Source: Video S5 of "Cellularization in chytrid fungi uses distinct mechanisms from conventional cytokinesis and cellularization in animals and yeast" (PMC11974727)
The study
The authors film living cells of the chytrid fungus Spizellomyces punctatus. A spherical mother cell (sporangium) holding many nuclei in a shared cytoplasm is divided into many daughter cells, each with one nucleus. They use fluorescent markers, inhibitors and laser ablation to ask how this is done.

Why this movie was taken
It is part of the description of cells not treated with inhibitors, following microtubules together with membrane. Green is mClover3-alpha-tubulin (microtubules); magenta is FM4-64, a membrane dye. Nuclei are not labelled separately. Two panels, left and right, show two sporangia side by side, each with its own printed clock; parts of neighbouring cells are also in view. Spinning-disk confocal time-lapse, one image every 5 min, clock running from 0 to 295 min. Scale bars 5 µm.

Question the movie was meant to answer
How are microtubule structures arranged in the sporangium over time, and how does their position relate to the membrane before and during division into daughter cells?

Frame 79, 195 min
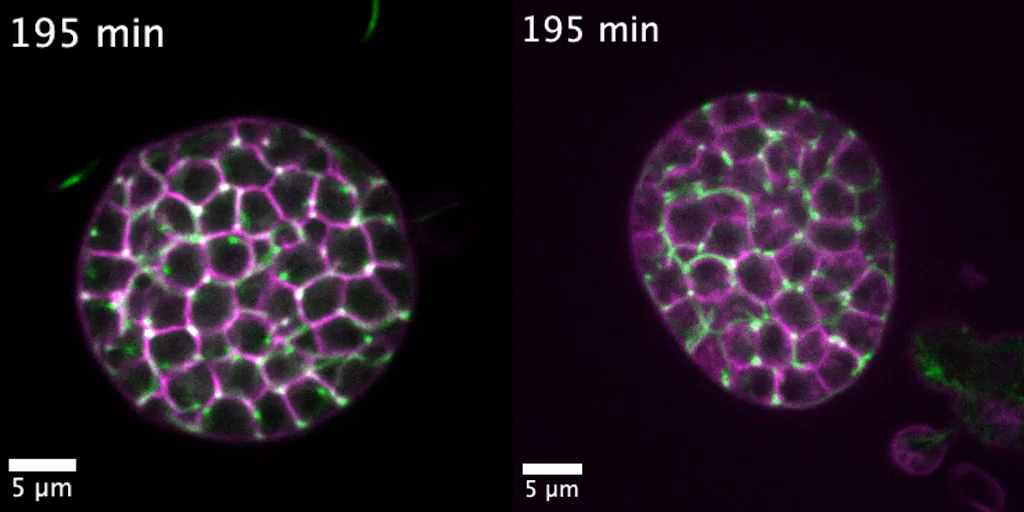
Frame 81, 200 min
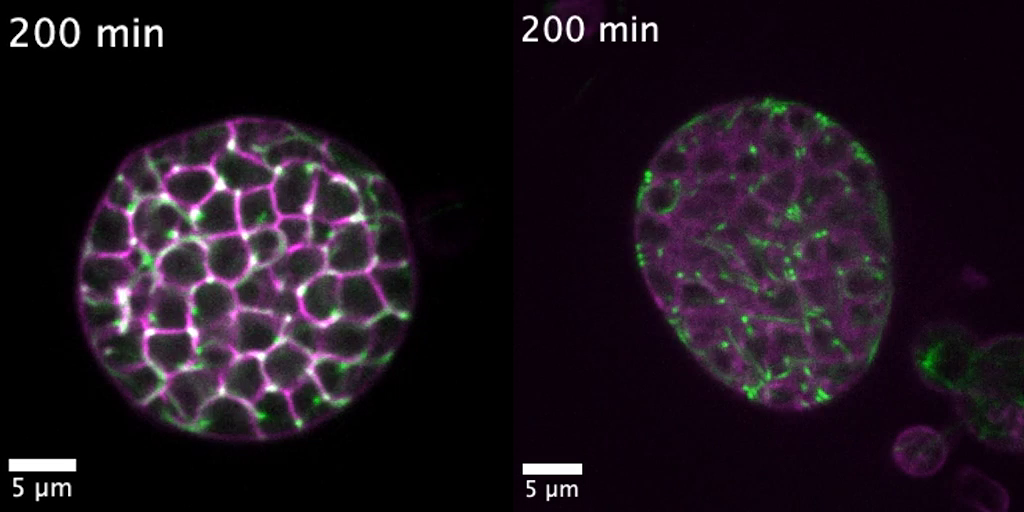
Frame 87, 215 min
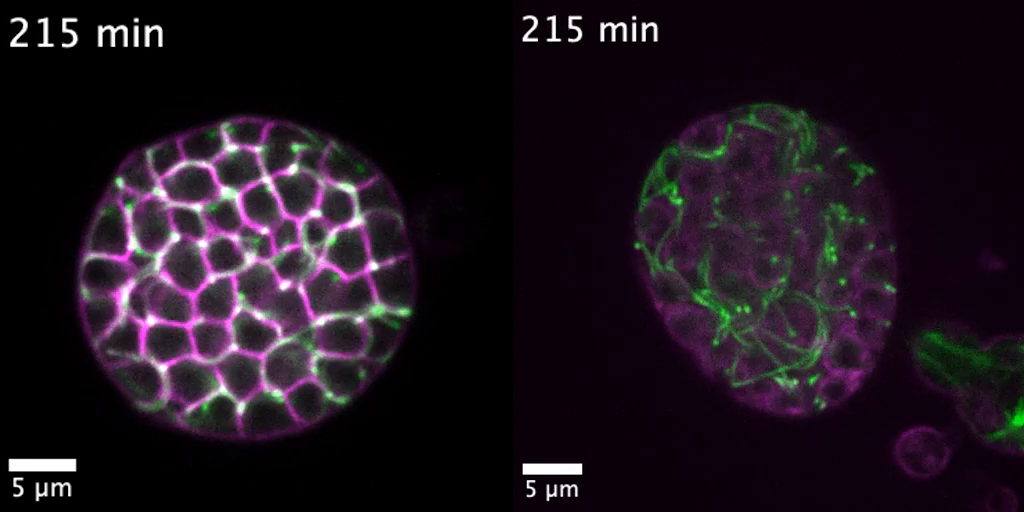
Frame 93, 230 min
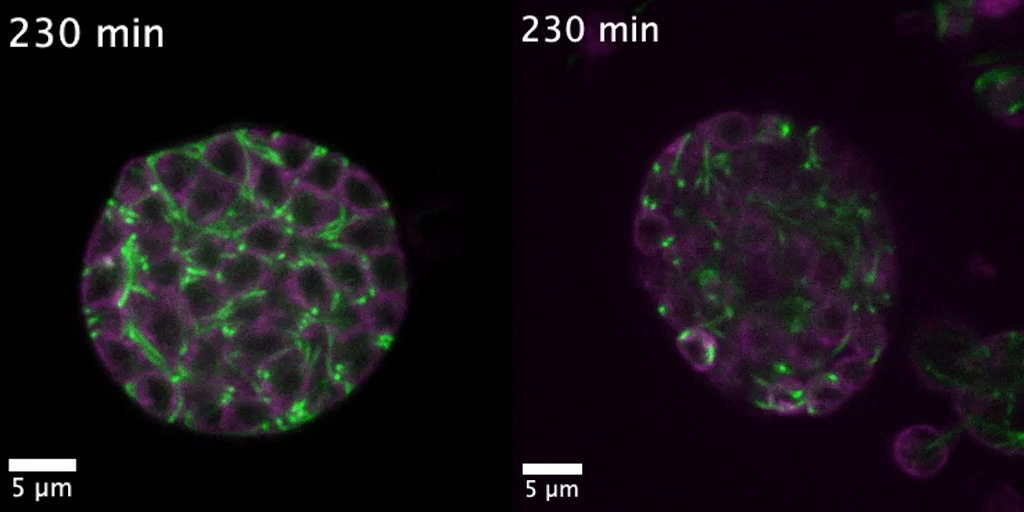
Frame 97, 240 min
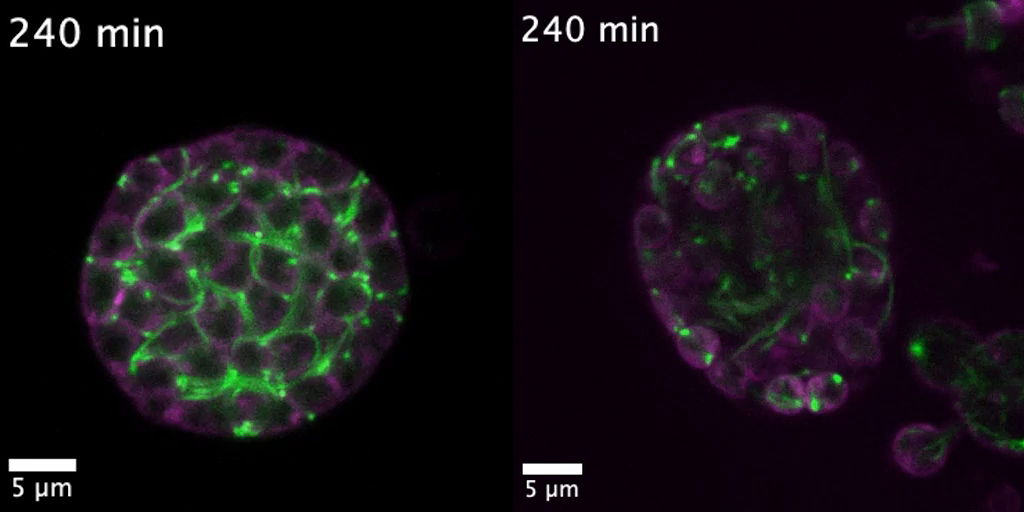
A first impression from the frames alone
Border dimming coincides with release of axonemes from static border tracks and the onset of rearrangement. Seen: before the change, tubulin lies along sharp FM4-64 borders and the mosaic shifts only modestly between views. Within 5-10 min the borders dim throughout the section, including at the sporangium surface, and tubulin becomes bundles and dots that are rearranged in every later view. The left cell keeps its bright mosaic while the right changes, so a shared acquisition change is unlikely. Inference: one cell-wide event may both detach tightly apposed daughter membranes and start flagellar movement. Candidates are final abscission, fluid secretion into the clefts, or a change that displaces FM4-64 from membranes. Loss of dye could look the same.

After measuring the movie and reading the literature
Daughter borders usually fade before the daughters move
When a chytrid mother cell finishes dividing, the bright membrane borders between its daughters fade, and in four of the five mother cells that could be timed the daughters began to shift about only afterwards, while in the fifth both changes fell within the same five-minute gap between images.

Late in this movie each of the two sporangia passes from a bright membrane foam to dim, separate daughters, and tubulin that had followed the borders becomes bundles and dots that change in every view. Both changes are real in 2 of 2 cells. The left cell was still brightening while the right dimmed, and a small neighbour did not change, so a shared acquisition change or bleaching is unlikely.

Do they coincide? The decisive tests, an independent membrane marker, a continuity test and second-scale imaging, cannot be run on these files. The order can be timed. I called an onset when two successive views left the cell's own baseline by 3 SD. In the left cell both onsets fall in the same 5-min interval. This supports the first reader and counts against a fixed delay. In the right cell dimming comes one image earlier: at 195 min borders are dim but tubulin is in place (correlation 0.74), and at 200 min it is rearranged (0.06). Movie S4, sampled about every minute, shows 14 min between onsets in one cell and about 13 min in the other, although the latter moves gradually and its lag is soft. The S6 cell shows about 9 min, judged only from the membrane pattern because its centriole label gave no usable onset. Dimming therefore leads movement in 4 of 5 sporangia, in 3 of 5 by an independent channel, and is unresolved in 1. Strictly for axonemes, it is 1 of 2, since only this movie labels tubulin.

The dimming itself is the authors' Stage 5. They describe one synchronous abscission, and Fig. 1B and the Fig. 4E control show the dim borders. Their Fig. S2B helps separate the two changes: under nocodazole one mother is dim while tubulin still lies along its borders, and a mother whose daughters lack cilia also dims. Both are drug-treated, one cell each. So flagellar movement is not needed for dimming.

Why the borders dim is untested. Parting of apposed membranes is the simplest account. Dye redistribution is possible because interior signal rises in some cells. Sporangium shrinkage appears as 6.5% of FM-defined area in the left cell, but about 3% by tubulin and 1-2% in S4 left, so I do not generalize it.

The nearest other precedent opened is Sphaeroforma, whose cells abruptly round up and detach around the 'flip'. What remains new is modest: a variable interval between foam dimming and movement, from five cells, with motion inferred from image decorrelation.

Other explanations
1. Blur from moving daughters causes all the dimming (8%). For: S4 right loses more contrast when motion starts, and S5 left changes in one step. Against: first dimming occurs with nuclei in place in S4 right and left, and unciliated nocodazole daughters dim.

2. FM4-64 redistribution: uptake, permeability, or rumpled/oblique membranes, with or without separation (25% as contributor). For: in S4 right interior p10 rises 85 to 104 while mean signal recovers; the S5 right interior rises at 195 min. Against: no interior rise in S5 left.

3. Dye wash-out or loss (10% for the first step). For: total signal falls sharply at the second step in S4 right and at the single step in S5 left. Against: most signal is kept at the first step in S4 right.

4. Fluid or pressure loss shrinking the sporangium (25% as contributor). For: FM half-maximum area falls 6.5% in S5 left, about 4% in S4 right (frames 463-475). Against: only about 1-2% in S4 left; tubulin half-maximum outline only about 3% in S5 left, nuclear-channel outline about 1% in S4 right; the right S5 cell could not be measured. Wall not labelled; pore opening not timed.

5. Focus, bleaching or display change (under 3%): neighbours unchanged.

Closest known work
Nearest: PMC11974727 (source; opened in passages). Same species and event, dimmed borders shown as synchronous abscission. Left as new: timing of dimming against movement.

PMC6855841 (Sphaeroforma 2019; opened in passages): FM4-64, a walled coenocyte, an abrupt 'flip', cells that round up and are no longer attached. Differs: ichthyosporean, no axonemes or motion in passages read.

PMC7213984 (Spizellomyces 2020; opened in passages): cellularization then release; no such sequence in passages read.

PMC8887899 (Rhizoclosmatium atlas; opened in passages): EM of developing zoospores with coiled flagella inside the sporangium, development continuing after cleavage; no live timing in passages read.

PMC12818911 (Batrachochytrium turgor; opened in passages): walled sporangia hold turgor and shrink in sorbitol; not this stage.

PMC13710129 and PMC12659703 seen in search results only. PMC12714308, the journal version, is not in the collection.

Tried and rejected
- First S4/S6 script ran out of memory.
- Right S5 half-maximum outline failed through box clipping; its fixed-threshold area is not relied on.
- A wave of dimming is not claimed: S4 left nearly uniform (2.8 min span); the S4 right 12-min span reflects its two-step drop.
- SAS6 spots in S6 gave no usable motion onset (baseline correlation 0.35).
- A fixed delay in all cells was rejected because of S5 left.
- Shrinkage as a general feature was rejected: about 1-2% in S4 left, and smaller in green channels.
- Duplicate frames (correlation 1.00) ignored; the S4 right and S4 left tables of a check were superseded by checks.

